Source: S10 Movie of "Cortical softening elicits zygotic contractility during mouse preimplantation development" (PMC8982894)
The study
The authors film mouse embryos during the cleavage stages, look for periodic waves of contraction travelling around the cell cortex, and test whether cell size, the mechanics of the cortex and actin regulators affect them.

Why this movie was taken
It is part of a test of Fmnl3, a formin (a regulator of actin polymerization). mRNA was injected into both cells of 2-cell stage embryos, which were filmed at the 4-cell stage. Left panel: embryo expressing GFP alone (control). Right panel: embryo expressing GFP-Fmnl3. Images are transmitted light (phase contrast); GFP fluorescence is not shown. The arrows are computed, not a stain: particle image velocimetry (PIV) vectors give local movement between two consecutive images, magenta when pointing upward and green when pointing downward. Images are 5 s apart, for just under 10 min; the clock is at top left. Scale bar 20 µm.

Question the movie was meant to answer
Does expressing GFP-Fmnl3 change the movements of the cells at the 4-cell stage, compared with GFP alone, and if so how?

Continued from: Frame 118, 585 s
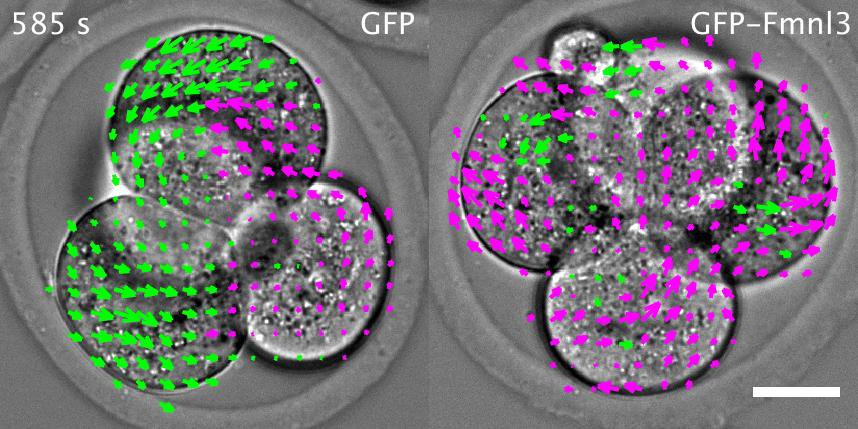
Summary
Beneath each blastomere's membrane, a cortex of actin and myosin II sets tension; a contraction travelling around it would push cytoplasm in a turning direction. All visible cells stay rounded and undivided throughout. In the GFP control, the upper cell swings outward near 70-80, 170, 260, 370, 470 (weakly) and 540 s, about every 70-110 s, and is moving roughly the opposite way half a cycle later. Before 270 s its flow swings to and fro without net turning; afterwards it makes about three turns in 310 s, despite slips at 320-330 and 445-480 s. Its free outline shifts only by a few tenths of a micrometre at most, the displacement passing from the flank beside the right-hand cell to the top in about 45 s. Neighbours surge at different times. In the GFP-Fmnl3 embryo, movement never stops, but whole-cell movement is about a quarter slower (roughly 0.07 against 0.09 µm per 10 s) and changes direction sooner. Shared drift dominates only at the start, when the zona moves too. Fmnl3-built actin probably alters cortical mechanics, but tension was not measured.

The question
Yes in this pair, though not conclusively. GFP-Fmnl3 does not abolish movement, but makes it weaker, less persistent and less periodic. Direction is better kept from one 10 s interval to the next in control cells (correlation about 0.4) than in Fmnl3 cells (0.15-0.28). Only the control's upper cell has a clear period, about 105 s; no Fmnl3 cell has one, and none completes a clear circuit. Fmnl3 movements are also more split within cells (370 s). In a companion movie, Fmnl3 blastomeres tended to move less than uninjected neighbours in the same embryo, but a vehicle-treated 4-cell embryo also had a clear period (about 104 s) in only one of three cells. This fits weakened contraction waves, perhaps from a stiffer cortex. The other control cells are only weakly periodic, rocking adds motion, and there is one embryo per condition, so many embryos are needed.

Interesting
First, the control's upper cell turns mostly in one direction after 270 s, at about 95 s per turn, but not before. The wave may settle into a path set by contacts or cortical asymmetry. I am moderately sure of the turning, but unsure of a preference, and wobble of the rounded cell could mimic part of it. Tracking waves in three dimensions, in intact embryos and isolated blastomeres, would test it.

Second, control neighbours sometimes surge in succession (205-230 and 490-510 s). Over the whole movie the upper and right-hand cells' movements are only weakly related (correlation about 0.3), and surge strengths hardly at all. Independent oscillators that occasionally coincide may suffice, with a little force passing through contacts. Confidence is low. Comparing embryos with and without E-cadherin adhesion would separate these.

Third, Fmnl3 cells more often contain opposing or curved flows: at 370 s the left cell's inner side and outer flank move oppositely. Formin-built actin might confine contractions to smaller domains, though the control also splits at times and an overlapping cell could mix signals. Confidence is low to moderate. Myosin II imaging with micropipette tension measurements, and an Fmnl3 mutant unable to assemble actin, would test this.

